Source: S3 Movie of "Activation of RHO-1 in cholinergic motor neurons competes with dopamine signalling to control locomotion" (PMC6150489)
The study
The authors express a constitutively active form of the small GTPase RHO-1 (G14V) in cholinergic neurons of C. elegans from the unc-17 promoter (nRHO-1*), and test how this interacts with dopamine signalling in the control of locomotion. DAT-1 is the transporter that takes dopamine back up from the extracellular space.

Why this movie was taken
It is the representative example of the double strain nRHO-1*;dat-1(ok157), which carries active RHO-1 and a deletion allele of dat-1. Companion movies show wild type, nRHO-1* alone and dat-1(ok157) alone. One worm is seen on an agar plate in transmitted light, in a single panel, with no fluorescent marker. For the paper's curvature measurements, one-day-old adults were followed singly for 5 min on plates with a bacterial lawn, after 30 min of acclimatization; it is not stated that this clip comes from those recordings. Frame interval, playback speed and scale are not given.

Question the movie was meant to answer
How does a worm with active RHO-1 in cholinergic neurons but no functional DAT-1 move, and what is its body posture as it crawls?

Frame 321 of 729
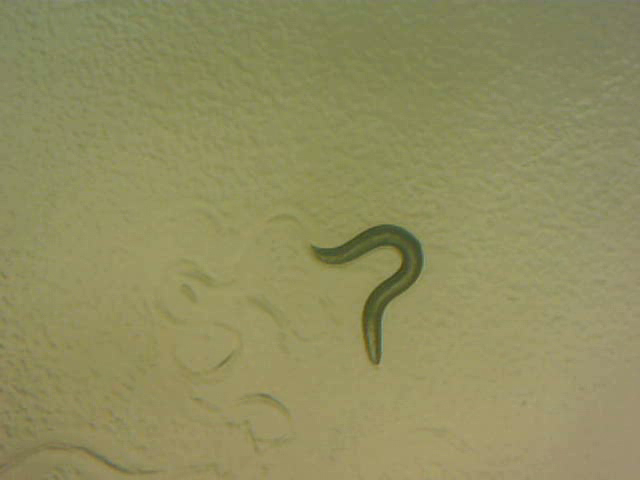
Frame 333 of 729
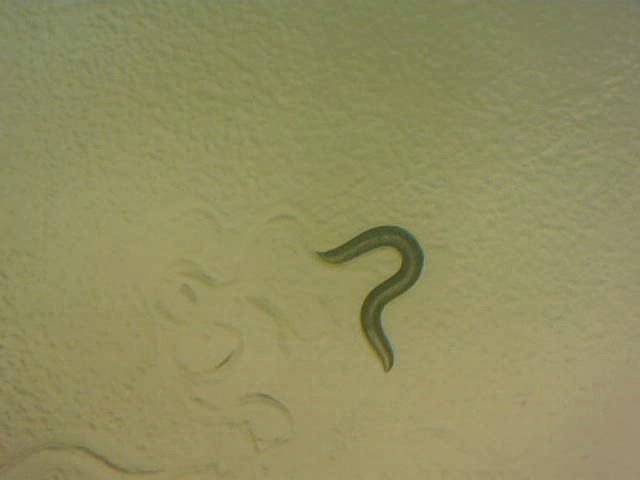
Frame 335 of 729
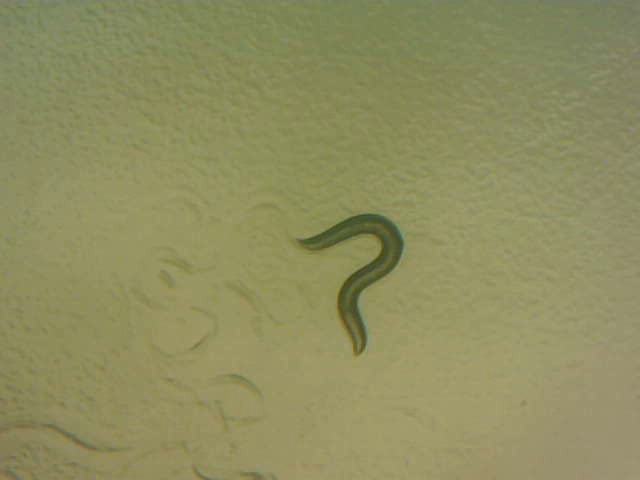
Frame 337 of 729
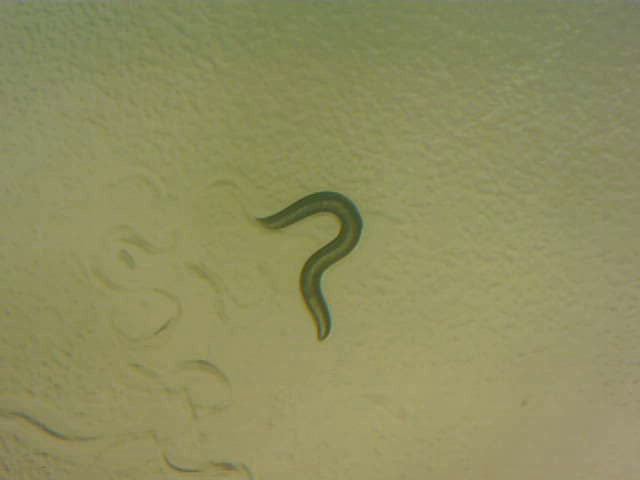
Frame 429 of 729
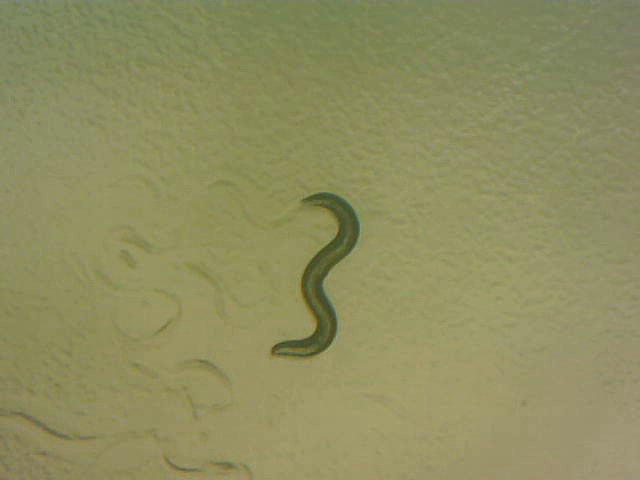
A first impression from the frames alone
A small corner travels with the body and is probably the vulva, which would make the deep bends dorsal. Seen: the trunk outline has a small angular corner near the apex of the deep bend around frames 333-354. A similar bump lies further along the same side around 375-396, and a corner reappears on the convex side of the next deep bend at 521-583. By eye it keeps about the same fractional position along the body, and a faint bump may sit there around frame 21. The bends stay pinned to the agar while this mark moves with the worm, so it is probably anatomy rather than a feature of the bend or track. Known: the vulva lies near mid-body on the ventral side. Inference: the larger-angle, steering bends are then dorsal and the counterbends ventral. The notes left this axis unresolved. It would also set the reorienting bend apart from classical omega turns, which are usually ventral.

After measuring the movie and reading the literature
Vulva bump shows the worm turns dorsally
A small corner stays at one mid-body point on one side of this single worm throughout the film, so it is very probably the vulva, already said to be swollen in this strain, which would make this one worm's deeper bends and one slow turn dorsal.

The first reader suspected that a small corner on the worm's outline was the vulva and that the deep bends were therefore dorsal. The corner is confirmed; its identity is a strong inference. The tests that would settle it, a higher-magnification view or a vulval marker, cannot be run here, and a search for the anus gave only a weak bump on the same edge.

I straightened the worm in 122 frames across the whole movie. One edge carries a corner 0.543 of the way from head to tail. It points outward in 116 of 122 frames and exceeds the opposite edge in 112. It does not drift, while a deep bend's apex slides from 0.51 to 0.71 of the body past it. It therefore belongs to the body and not to the bend or the track. It is flatter when that edge is concave, and missing in 6 of 45 such frames.

A one-sided projection just behind mid-body is where the vulva lies (established knowledge). The source paper's Methods mention a swollen vulva in nRHO-1* animals, and heat-shock RHO-1 gives vulval swelling. The rescue strain shows a similar mark in 16 of 21 frames of one stretch, though its wave ran toward the end I labelled head. Wild type and dat-1 show only faint, unreliable peaks. The nRHO-1* and dop-1 movies are not testable: peaks there scatter, drift or change edge. Two worms against two do not demonstrate swelling. I put the vulva at 0.93; a scar or debris is the main rival.

The corner lies on the convex edge of the deep bends, so these are dorsal if it is the vulva. Every dorsal peak exceeds every ventral peak at 5 of 6 body stations, from 2-3 bends per side; they overlap at 0.45, and the front half is nearly symmetrical by percentiles. Behind the vulva the gap is clear. The body axis rotates about 160 degrees dorsally. Any steady turn needs larger inner bends, so no special mechanism is required, and none was tested.

This differs from the ventral omega turn, but dorsal reorientation, including by a shallow dorsal bend, is described in wild type. A dorsal preference of the strain is not shown: one worm, one turn. The two straight-crawling controls have almost no net bias, and the rescue worm's first uncoiled frame bends similarly both ways. Figures 1-7 show no curvature split by side. What is new is the axis assignment in this clip alone. Scoring turn side against the vulva in many animals would test for a bias.

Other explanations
(a) Bend kink or agar/track feature: excluded; apices pass the mark and it persists in 39 of 45 counterbend frames; <0.01. (b) Segmentation or compression artefact: against it, visible in raw crops, one edge only, both halves; <0.01. (c) Cuticle scar, blister or stuck debris near mid-body: also body-fixed; not excluded by pixels, only made unlikely by position and the S5 match; about 0.06. (d) Head and tail swapped: against wave direction and casting; would not change which edge is marked; <0.01. (e) Asymmetry produced by the bump acting on the midline: may add near 0.54, but asymmetry also holds at 0.25, 0.35, 0.65 and 0.75 and in the heading change. (f) Asymmetry is simply what any steady turn requires, with no strain preference for the dorsal side: favoured (about 0.9) over a dorsal trait; net curvature is 0.15 and 0.20 rad per body length in S1 and S4 against 1.52 here, and S5's first uncoiled frame, if its mark is the vulva, has dorsal +11.9 and ventral -10.

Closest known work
Nearest for the anatomy: PMC6150489 (opened), swollen vulva in nRHO-1*; does not use it to orient bends. PMC3046162 (opened, passages): adult heat-shock RHO-1(G14V) causes vulval swelling, 90% penetrance at 12 h; same protein, different promoter. It is probably the cited ref 75, judged from its topic, not checked. Nearest for the turn: PMC5030097 (opened, passages): wild-type omega turns reorient ventrally, delta turns reorient dorsally through the ventral side, and some escape responses reorient by a shallow dorsal bend; same kind of non-omega dorsal reorientation, different genotype and context. Abstracts only: PMC4653917 (gradual shallow turns), PMC12393025 (tracker using user-identified dorsal and ventral sides), PMC7877767 (dop-2 circling under ethanol). What is left as new: only the axis assignment for this one clip.

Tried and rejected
Wide high-pass left the travelling bends dominant; replaced by a narrower one. Coiled frames in S2, S5, S8 defeat the midline. Peaks in short uncoiled stretches looked like repeats in S2 and in S5 f395-450, but on overlay both stretches are unsafe: S5 f435 and S2 f621 are self-touching or nearly so, and S2 f1-30 peaks scatter over both edges with an uncertain head end. S8 peaks drift (0.42-0.45) on one edge, then appear on the other. None of these is counted. S1 and S4 peaks near 0.48 are about 2-3 SD, and the S1 opposite edge has one almost as high (0.0036 against 0.0044). Searches for dorsal bias and dopamine-dependent turn side gave no direct match.

